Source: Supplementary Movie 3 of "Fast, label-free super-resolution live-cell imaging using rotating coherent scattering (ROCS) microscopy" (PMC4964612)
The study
The authors present a label-free microscope in which a 488 nm laser beam circles once around the sample during each camera exposure, under total internal reflection with dark-field detection. They test it on living mouse macrophages (J774 line) and on helical bacteria.

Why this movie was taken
It is one of the live-cell examples. A single untreated, living macrophage on a coverslip was filmed; silica (SiO2) beads 350 nm across were added to the chamber right before acquisition started. There is no dye or fluorescent marker: brightness is laser light scattered where the refractive index changes, close to the coverslip only. The blue-to-white colour is a false-colour intensity scale. Fine speckle can be part of the coherent image. One panel. Recorded at 44 Hz; the file has 350 frames, which by the printed clock (0 to 31.759 s, real time) are about 0.09 s apart. The supplement says imaging lasted several minutes. Scale bar 2 µm.

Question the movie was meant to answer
What do the cell, its protrusions and the added beads do over time?

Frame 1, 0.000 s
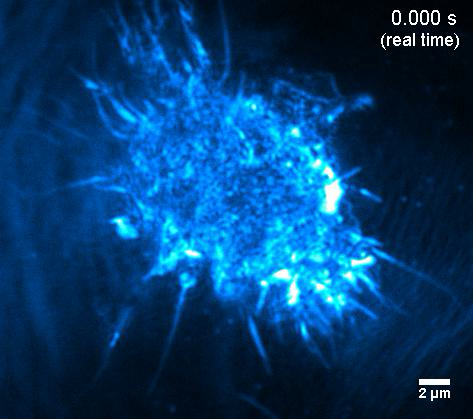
This macrophage is a professional phagocyte, pressed against glass and surrounded by thin feelers with which it can explore its surroundings. Its filopodia are membrane tubes around bundled actin: polymerisation at the tip extends them, while retrograde actin flow and myosin pull them back. In other work on macrophages, particles caught on filopodia are drawn to the cell body and engulfed at an actin-rich cup. The freshly added 350 nm silica beads offer such targets, so the film can test whether protrusions find, hold and transport them within half a minute.

At the start the cell is well spread, about 15 µm across, with filopodia around most of its margin, some reaching 6–7 µm. Several look interrupted or detached, probably because they rise out of the thin illuminated layer above the glass. On one flank a faint veil with thread-like edges spans between protrusions, probably a thin lamella or ruffle. The fine grain beneath the body combines cortex, membrane and organelles with coherent speckle. The strongest scatterers sit at the margin; the largest, 1–2 µm long, is too big for one bead and could be folded membrane or a bead cluster. No bead can be identified with confidence yet, and one frame cannot show which protrusions are growing.

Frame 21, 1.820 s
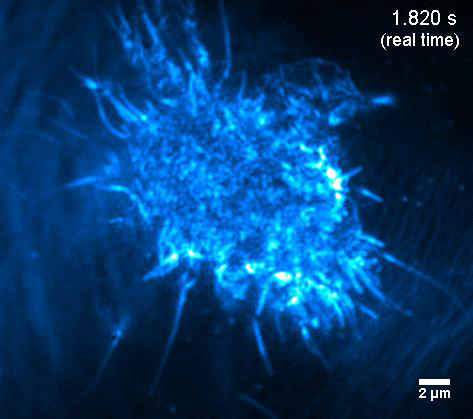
The macrophage is remodelling its edge while most of its long filopodia hold position, which suggests they are anchored to the glass or stiffly bundled. The veil beside the stout protrusion pushes its thread-like rim outward by about 1 µm, and that protrusion's visible tip moves out by about 1.5 µm. Actin polymerisation in other cells usually advances an edge at about 0.1–0.2 µm/s, so growth alone is unlikely. Probably a ruffle and filopodium are also bending down into the illuminated layer.

The largest marginal scatterer shrinks into a row of smaller spots, and on the opposite flank an isolated bright body fades, leaving faint threads; it may have lifted from the glass, moved away or flattened. Most of these changes fall between 0.27 and 0.64 s, when the filopodia and an isolated speck off the cell also dim together and come back sharper. A focus change therefore probably exaggerates their speed, and the shrinkage favours a membrane fold over a compact bead cluster only weakly. No bead capture is visible.

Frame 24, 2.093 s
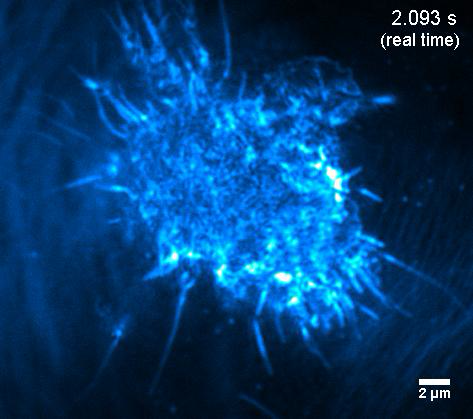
The macrophage keeps its overall footprint and its filopodia stay where they were, so this quarter-second captures a held adhesive posture with activity confined to the veil. The veil's rim swells smoothly outward by roughly 0.3–0.5 µm on the side facing the stout protrusion, while that protrusion's tip stays put. The two therefore need not move as one unit. The rim still outpaces typical actin polymerisation, so a loose ruffle is probably swinging or settling toward the glass.

Beneath the body, one small scatterer brightens within 0.1 s and persists, though weaker by the end, and another on the lower margin also strengthens. A vesicle or patch of membrane may have come closer to the glass, but coherent interference could do the same. The row of marginal scatterers barely moves, as expected for a membrane fold or attached material. No bead capture or inward transport is visible.

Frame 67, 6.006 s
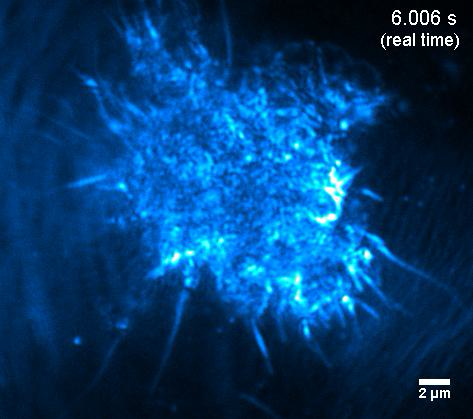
The macrophage is now spreading its veil in earnest, while freely moving particles, probably the added beads, come within reach of its filopodia. The veil's rim advances about 1–1.5 µm in 4 s and its interior fills with short strands as the stout protrusion's bright tip fades into a broader wedge. This suggests a ruffle settling toward the glass while actin extends it, although this view cannot separate the two.

At the adjacent margin, the row of scatterers gradually lengthens into a curved arc that hooks inward, favouring a membrane fold whose contact spreads along the edge.

On the isolated filopodium, a bright node slides about 0.5 µm bodyward at roughly 0.1 µm/s before any bead has touched the shaft. Beads riding actin flow on tethers in other cells move at about 0.15 µm/s (PMC8960877), so flow inside the shaft could carry a bulge or kink inward. Nearby, compact spots appear. One shifts by roughly 2 µm and is then gone, as expected for a diffusing 350 nm bead; another stays put for over a second, about 3 µm from the filopodium, probably stuck to the glass. A bright spot by the base of the long filopodium on the far flank persists for 2 s and could be a bound bead or folded membrane. No bead transport is visible yet.

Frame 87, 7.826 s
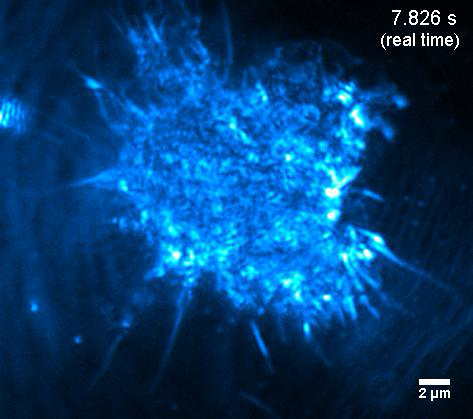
The macrophage is now reshaping its leading flank: the wedge beside the veil separates into two blunt fingers, while the notch below it fills outward by about 1 µm. Its diffuse scatter condenses into bright patches, mostly after 6.9 s. Local actin protrusion and a ruffle folding onto the glass could together explain this, since the advance remains fast for polymerisation alone.

At the neighbouring margin, the arc loses its inward hook and breaks into compact spots with an outward spike, so its lengthening was not sustained contact spreading; a fold that forms and relaxes fits better. On the far flank, the thick filopodium acquires a broad base joined to the body, probably membrane spreading along its shaft.

The bead-like spot near the isolated filopodium stays fixed, and another arrives and holds still for over a second, as if stuck to the glass. A larger, fringed body enters well beyond the filopodia, probably a bead cluster or debris. The cell visibly captures none of them.

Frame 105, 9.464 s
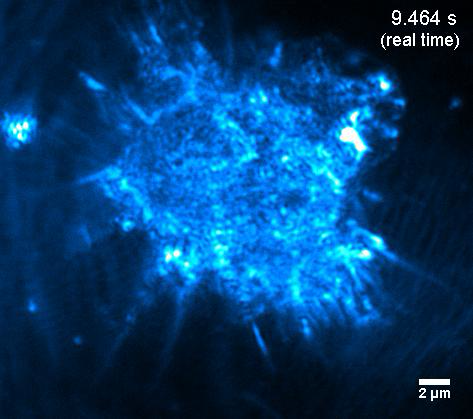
The macrophage is gathering membrane against the glass at its active flank. Patches at the base of the two blunt fingers strengthen in place from about 8.4 s and merge by 9.2 s into its strongest scatterer, about 1.5 µm long. No particle visibly arrives there, so a thickening ruffle fold in closer contact is more likely than a captured bead. The neighbouring marginal spots fade meanwhile, as expected for a relaxing fold.

On the far flank, the edge below the thick filopodium moves outward by up to 1 µm, forming a continuous ledge. This supports membrane spreading from the filopodium's base, probably actin-driven but perhaps partly settling. On the isolated filopodium, the bright node creeps another 0.4 µm bodyward, still without a bead on the shaft. At 9.464 s several filopodia dim together with a bead stuck to the glass, so a focus shift explains the dimming and the cell need not have withdrawn them.

The fringed body, about 2 µm wide, drifts further into view and resolves into compact spots, consistent with a bead cluster nearing the glass, though interference could create the spots. It remains several micrometres from the filopodia. The two bead-like spots stay fixed; no uptake is visible.

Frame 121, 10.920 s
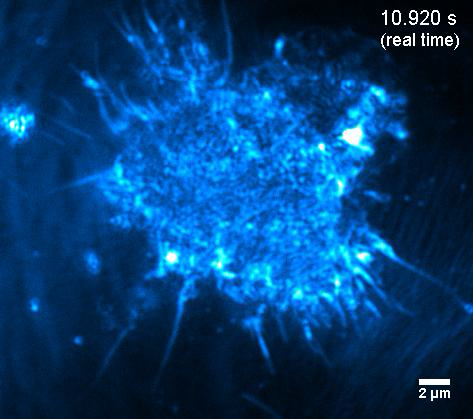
The macrophage's outstretched filopodia may now have met their first bead. A particle appears at the outer end of the long filopodium on the flank below the blunt fingers by 10.465 s and stays there for nearly half a second. That fits tethering, but chance sticking to nearby glass remains possible, and it is not yet drawn inward. Another particle wanders by about 1 µm a few micrometres from the opposite margin, as expected for a free bead, while the two fixed spots stay put.

The filopodia that dimmed earlier reappear in the same places within 0.2 s, as a stuck bead also does, so they had not retracted. The node on the isolated filopodium keeps creeping bodyward, by about 0.4 µm.

At the active flank, the strongest scatterer loses its tail and becomes compact, while patches beyond it align into a ridge along the upper finger. Membrane is probably gathering into a ruffle fold, perhaps supported by actin. Nearby, a small spot beneath the body holds position for about a second, possibly a vesicle or local membrane contact. No uptake is visible.

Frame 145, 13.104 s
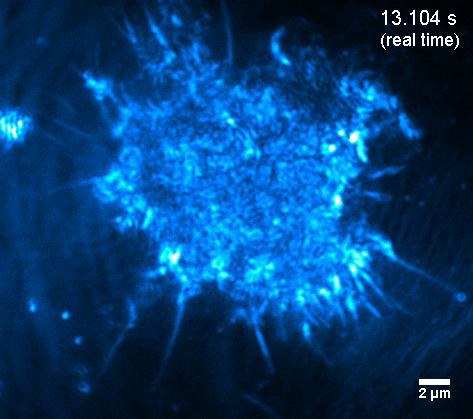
The macrophage is now probably hauling in its first bead. The particle at the end of the long filopodium holds still until about 11.8 s, then moves about 1 µm toward the body by 13.104 s, mostly along the shaft and in line with its outer end. Optical-trap work on J774 cells found filopodia retracting with attached beads at up to about 0.6 µm/s, so actin-based pulling is plausible, although this pull is slightly faster. Thermal swinging of a tether could contribute.

On the opposite flank, the isolated filopodium may have caught a bead too. A fringed particle sinks beside its outer end, sharpens by 12.1 s and then keeps its place for a second; tethering and sticking to the nearby glass would look alike so far. Other bead-like spots farther out hold position, probably stuck to the glass.

At the active flank, the strongest scatterer persists until 12.4 s, then breaks into small spots and a short ridge by 12.7 s. This favours a collapsing or lifting fold over stable cargo. The lower finger extends about 1 µm and narrows, and a thin filopodium becomes visible below it; growth and settling toward the glass could both contribute. No uptake is visible.

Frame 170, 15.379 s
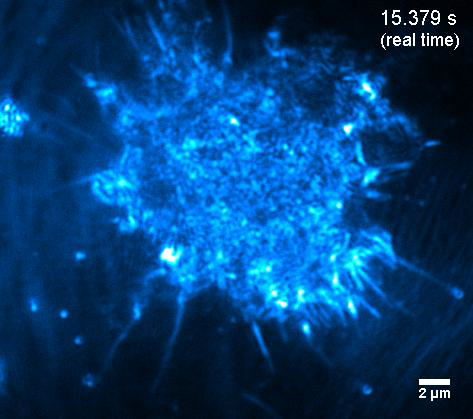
The macrophage keeps hold of its first bead but stops hauling it. The particle advances another 0.3 µm by about 13.6 s, making roughly 1.3 µm in under 2 s, and then stays within 0.1 µm at the filopodium's end. Its persistence strengthens the case for attachment, while the abrupt stop suits one brief actin-based pull or a tether swinging into a stable position.

On the opposite flank, the bead beside the isolated filopodium's outer end starts to travel, about 0.45 µm bodyward at roughly 0.2 µm/s, while spots stuck to the glass nearby do not move. It is therefore probably tethered. The pace is close to that of beads carried by actin flow on tethers in other cells (about 0.15 µm/s; PMC8960877). Another particle nearby jumps up to 2 µm between views, as expected for a free bead, and passes uncaptured.

At the active flank, the notch opens and its ragged margin becomes a smooth concave arc by about 15 s. In other cells, actomyosin tension produces such arcs between adhesions, so tension is plausible here, although membrane lifting could also clear the notch. A spike emerges beyond the lower finger after 13.8 s and lengthens to about 1 µm, probably by growing or tilting into the illuminated layer. The upper ridge gathers into a stronger patch, consistent with folding membrane. No uptake is visible.

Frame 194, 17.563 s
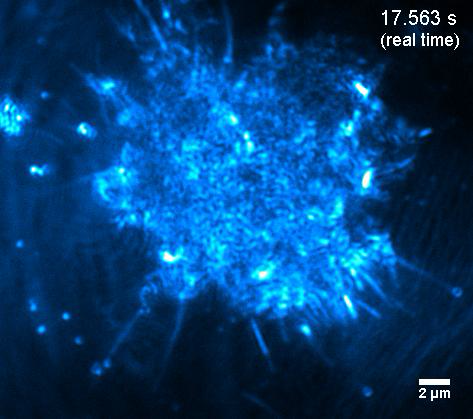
The macrophage speeds up its haul on the isolated filopodium, on the flank opposite the blunt fingers. The bead moves about 0.9 µm bodyward in 2.2 s, faster after 15.4 s at about 0.4 µm/s, and a second bead appears beside it by 16.8 s and moves with it. As the shaft's outer part straightens, its kinked base winds into loops. In other cells, filopodia buckle into helices as their actin shaft twists, while still pulling (PMC8960877), so an actin-driven haul is plausible, though incoming shaft piling up at its base would also buckle. Spots stuck to the glass nearby stay fixed, so stage drift cannot explain the motion. A larger particle passes there without being kept, and two compact groups settle farther along this flank around 17.5 s, probably beads landing on the glass. The first tethered bead stays stalled.

At the active flank, the concave arc thickens and breaks into patches, so any tension holding it was brief. Membrane instead condenses at the lower finger's base into a bright spot that persists from 16.5 s, probably a tight fold; no particle visibly arrives there. No uptake is visible.

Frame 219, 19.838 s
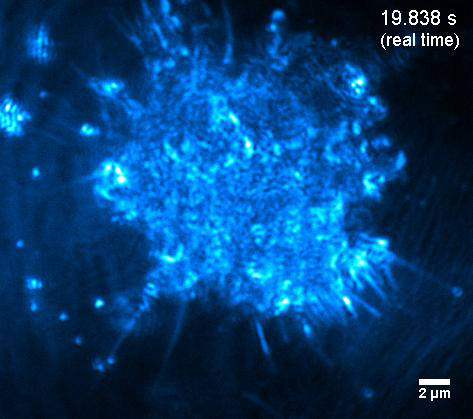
The macrophage now folds its active flank back. The upper finger's tip moves about 1 µm inward by 18.746 s, then fades by 19.110 s, leaving short fragments nearer the body. The lower finger shortens less and thickens into an upturned rim, while the bright spot at its base opens into a hook and disperses. This is fast for actin retraction alone, so a poorly anchored ruffle is probably curling back or lifting. The hook's dispersal supports a fold rather than stable cargo.

Farther along that margin, the strong patch gains a ring about 1 µm wide from 17.927 s. Membrane could be rolling into a cup, but interference fringes could look similar, and no particle visibly arrives there.

On the opposite flank, both beads stay with their filopodium but advance only about 0.2–0.4 µm. The looped base persists, consistent with a slowing haul on a buckled shaft. The first tethered bead remains stalled. A fringed cluster drifts in beyond the cell, and no uptake is visible.

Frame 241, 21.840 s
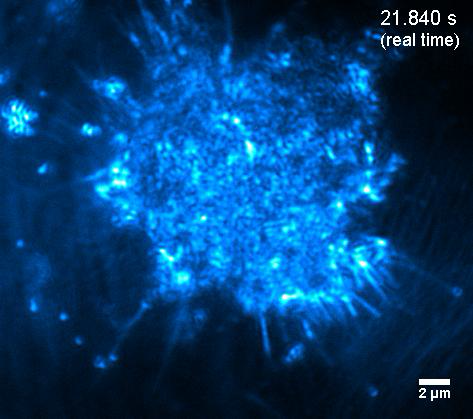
The macrophage takes the slack out of its two-bead filopodium without bringing the beads in. The loops at the shaft's base shrink from about 20.8 s and are nearly gone by 21.84 s, leaving a straighter shaft with a small node, while the beads move 0.2 µm or less. Either the cell pulled in the slack while the beads stayed held, perhaps by the glass, or a twisted actin core unwound. Bright patches strengthen in the body just behind the base, possibly where shaft membrane or actin is gathering. The first tethered bead remains stalled.

A tumbling particle, probably a bead cluster, passes between neighbouring filopodia and alternates between ring and compact forms as its height or orientation changes. By 21.84 s a similar cluster lies over 5 µm farther along, too far for diffusion alone; it is probably a second particle.

At the active flank, the ring disappears and its patch turns diffuse, which argues against the membrane cup I suggested. Nearby fragments align into a short ridge, consistent with refolding membrane. No uptake is visible.

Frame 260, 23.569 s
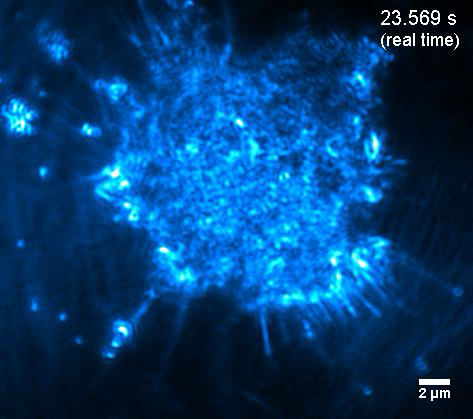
The macrophage resumes its haul on the two-bead filopodium: the node near the shaft's base moves bodyward and the beads follow by about 0.8 µm in 1.7 s. At about 0.5 µm/s they outpace beads riding actin flow on tethers in other cells (about 0.15 µm/s; PMC8960877), so active pulling of the shaft's core, or release of stored slack, may add to the flow. The node was already shifting before anything touched the shaft. Any hold by the glass that stalled the beads has apparently yielded, although swinging in drifting fluid could contribute.

The filopodium has probably also met a larger target. Beyond its neighbour, a cluster brightens by 22.113 s, with the other still in view, which confirms two particles. A fringed body then reaches the shaft by 23.023 s and becomes compact beside the beads. Half a second of contact fits adhesion but does not prove capture. The first tethered bead remains stalled.

At the active flank, the lower finger breaks down while the ridge above opens into a narrow loop about 1.5 µm long by 23.296 s, probably a ruffle folding over. The earlier ring's disappearance warns against calling it a cup, and no uptake is visible.

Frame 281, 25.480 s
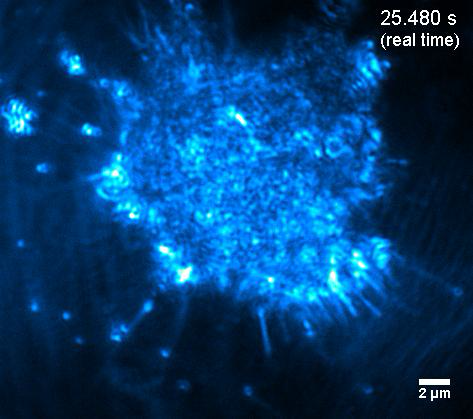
The macrophage advances its two-bead filopodium steadily but fails to keep the larger target. The beads move about 1.1 µm bodyward at roughly 0.6 µm/s while the shaft straightens and the patch behind its base strengthens, consistent with sustained actin-based pulling and membrane gathering there. The fringed body crosses beyond the beads by 24.206 s and fades into a faint ring, so the contact I suggested was not lasting adhesion. A new node on the shaft stays still; it could be a membrane bulge or a buckle.

Two other filopodia may have met targets. A particle settles on the neighbouring long filopodium at 23.842 s, pauses for half a second and then creeps about 0.3 µm toward the body, so it is probably tethered and already being hauled. The tumbling cluster on the upstream flank drifts about 1.5 µm, then stays compact from 24.843 s near a faint filopodium's outer end, where tethering or sticking to glass could explain it. The first tethered bead remains stalled.

At the active flank, the narrow loop breaks into fragments, supporting a transient ruffle fold rather than a cup. No uptake is visible.

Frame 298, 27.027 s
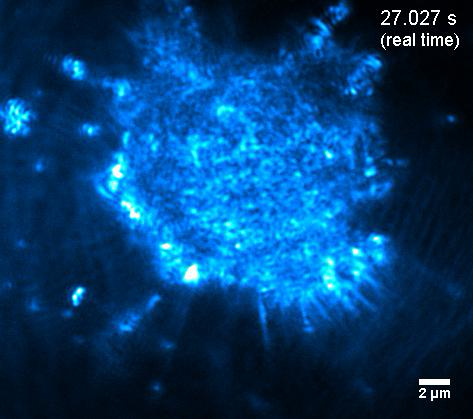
The macrophage reels in its pair and then stops it, while hauling faster on the neighbouring filopodium. The pair moves another 0.9 µm bodyward by about 26.5 s, with the shaft's node following; the outer bead then halts, though the inner one still creeps. The particle on the neighbouring shaft advances about 0.5 µm at roughly 0.3 µm/s, strengthening the case for a tether. Spots stuck to the glass stay put, so stage drift is excluded; actin-based transport is likely, though swinging in fluid could contribute. A diffuse particle nears the pair from 26.481 s and blurs it, so contact is uncertain. A bead cluster moves nearly 4 µm and turns compact without capture. The first tethered bead dims last, together with glass-bound spots and other peripheral structures, so focus is responsible and it need not have detached.

At the active flank, loops flatten into short ridges as the upper patch loosens into a row, consistent with unfolding ruffles. Nearby, a fringed streak emerges beyond the margin, either a protrusion settling or drifting beads. A curved thread about 3 µm long beneath the body persists past 26 s, then fades, perhaps a membrane fold or tubular organelle leaving the glass. No uptake is visible.

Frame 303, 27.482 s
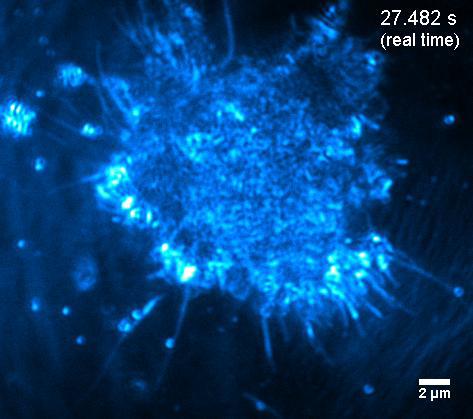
The macrophage keeps hauling two of its three moving beads: over 0.45 s the pair's inner bead and the particle on the neighbouring filopodium each move about 0.2 µm bodyward, their usual pace, while the pair's outer bead stands still. Filopodia, tethered beads and beads stuck to the glass all sharpen together within 0.3 s, so refocusing, not growth, probably explains the newly visible processes, including a long arched one and a thin spike by the row of marginal folds.

The sharper view shows the inner bead as a compact round body, separate from an elongated streak farther in along the shaft. It also corrects an earlier reading: both filopodia appear to continue several micrometres past their beads, so the beads probably sit along the shafts and not at the tips. Retrograde actin flow inside a shaft could carry membrane-bound beads inward without the whole filopodium shortening. The first tethered bead reappears in place at the end of a continuous shaft, which supports attachment.

The nearby bead cluster wanders 1–2 µm and fades to a faint ring, as expected for one leaving the glass uncaptured. The marginal patches resolve into small loops, consistent with folded membrane. No uptake is visible.

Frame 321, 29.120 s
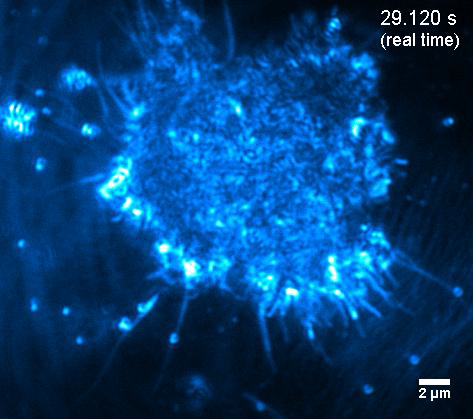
The macrophage now hauls its cargo unevenly. The inner particle of the pair moves about 0.5 µm bodyward, mostly by 28.028 s, while the outer one does not advance, so they no longer travel as a unit. The inner particle catches up with the elongated streak on the shaft and overlaps it, while the streak itself stays in place; it is therefore probably a bead moving over a resting fold or bulge. Different coupling to retrograde actin flow inside the shaft, or a snag at the outer bead, could explain the split. The bead on the neighbouring shaft creeps about 0.35 µm inward more steadily, at roughly 0.2 µm/s, so its tether looks increasingly convincing. The first tethered bead stays stalled.

A fringed cluster passes the pair around 28.574 s and moves on, so proximity alone did not secure it.

At the active flank, a short outward spike gives way to a bright hook, and by 29.120 s a curved rim appears about 1 µm beyond its former edge, while patches strengthen at the upper corner. A ruffle is probably curling and settling there again. No uptake is visible.

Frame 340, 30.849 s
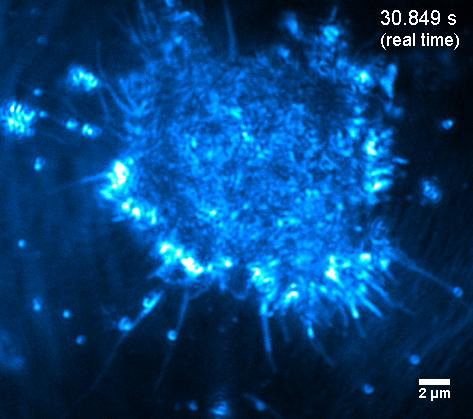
The macrophage keeps transporting cargo unevenly while its active flank folds again. On the two-bead filopodium, the inner particle moves another 0.4–0.5 µm bodyward while the outer one is still, leaving them about 2 µm apart. The inner particle travels along the side of the elongated streak as a round body, so sliding along the shaft on retrograde actin flow is plausible and a moving membrane fold is less likely. The neighbouring bead gains only about 0.2 µm, so its haul is slowing; the first tethered bead stays stalled.

On the active flank, the hook fades as a loop brightens outside it, strongest around 30.303 s, then condenses to a patch. Below it, the edge splits into short parallel ridges, as expected for a ruffle pleating on the glass. At the upper corner, a diffuse body becomes a sharp wedge about 2 µm long, either a ruffle tip touching down or a bead cluster settling.

On the opposite flank, a new particle appears near a faint filopodium by 30.030 s and remains, tethered or stuck to the glass. No uptake is visible.

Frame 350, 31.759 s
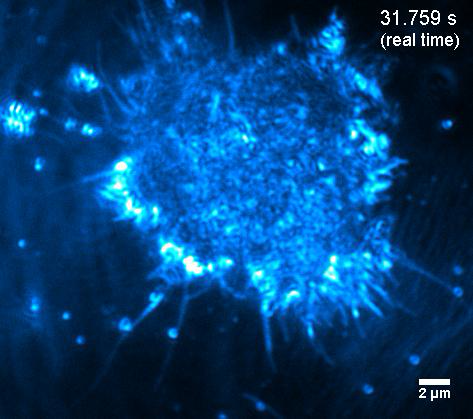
The macrophage ends the film still drawing in one bead along the two-bead filopodium. The inner particle moves another 0.5 µm bodyward and passes to the inner part of the streak, stopping 1–1.5 µm short of the margin, while the outer one stays put. Its round shape and passage along the streak favour a transported bead; retrograde actin flow is plausible but not reported here. The filopodium still extends about 4 µm beyond the outer bead, so the bead's inward travel did not require the whole shaft to shorten. The neighbouring bead gains only 0.1–0.2 µm. The first tethered bead stays stalled, and another particle appears within 1 µm of it at 31.2 s and holds its place beside the shaft.

At the active flank, the wedge narrows and joins the marginal patch into one oblique ridge by 31.304 s, favouring a ruffle tip over a settling cluster. Below it, patches merge into a forked fold and the parallel ridges fan outward, with the spike about 0.5 µm longer, probably from local protrusion and membrane settling.

Two fringed bodies beyond this flank fade without attaching, as expected for clusters leaving the illuminated layer. In 31.8 s, the cell thus probably tethers a few beads and transports some unevenly, while its ruffles fold and reopen; no uptake is visible.

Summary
The macrophage explores its surroundings with two structures: stiff, long-lived filopodia and a restless ruffling margin. Filopodia probably tether beads and carry them inward by actin-based transport. At 0 s the cell is spread, with filopodia around it and no identifiable bead; a bright node already slides along one filopodium, about 1.8 µm bodyward by 10.9 s. From about 2 to 9 s the veil spreads and bead-like particles arrive, several sticking to the glass. A bead reaches one long filopodium by 10.465 s, moves about 1.3 µm inward between 11.8 and 13.6 s, then stalls to the end. On the opposite flank, a bead lands beside the isolated filopodium by 12.1 s, is joined by a second at 16.8 s, and travels about 4.7 µm between 13.1 and 26.5 s, with a pause from 18.7 to 21.5 s and then about 0.6 µm/s. It then stops while the inner bead moves on. A neighbouring filopodium holds another bead from 23.8 s and moves it about 1.7 µm by the end. Throughout, the active flank's ruffles fold, loop and reopen within seconds, and that flank ends 3–4 µm further out than the body's initial edge. Larger clusters mostly drift past; a few settle near the cell.

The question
The movie answers it partly. The cell holds its place while its ruffles remodel fast (0, 9.464 and 31.759 s); part of this is probably membrane entering or leaving the illuminated layer. A fixed macrophage imaged similarly keeps its pattern nearly unchanged for seconds, so the remodelling belongs to the living cell, apart from brief focus shifts near 0.5, 9.5 and 27 s. Filopodia largely keep their positions. Beads diffuse, stick to glass or become tethered, and inward transport shows best from 13.104 through 17.563 to 26.5 s while spots on the glass stay fixed. Tethering and transport are therefore well supported for a few beads, but bead identity, attachment chemistry and the motor are inferred. No uptake is seen within 31.8 s, so the beads' fate remains unanswered.

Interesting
1. The two-bead filopodium reaches the same outer end before its bead lands (10.920 s) and after the bead has travelled (31.759 s). This suggests cargo moving along a shaft without whole-filopodium retraction. Yet 0.6 µm/s exceeds flow-borne beads on tethers elsewhere (about 0.15 µm/s; PMC8960877). Fairly sure of the transport, unsure of the motor. Test with fluorescent beads, an actin label, and myosin or actin inhibitors.

2. The two-bead shaft forms loops at its base (17.563 s), which disappear by 21.84 s, as fast hauling resumes. A twisting actin core can buckle helically in other cells (PMC8960877), or slack may pile up at the base and then be drawn in. Sure of the loops, unsure of the cause. Test by three-dimensional actin imaging with an optically trapped bead to measure force and rotation.

3. Bright patches build up along the margin near the bases of the hauling filopodia (27.027 and 31.759 s). They could be membrane and actin gathering to receive cargo, or unrelated ruffles. Low confidence: the brightening extends beyond those bases and refocusing sharpens it. Test whether it follows bead contact in many cells, using actin and membrane markers and longer recordings.

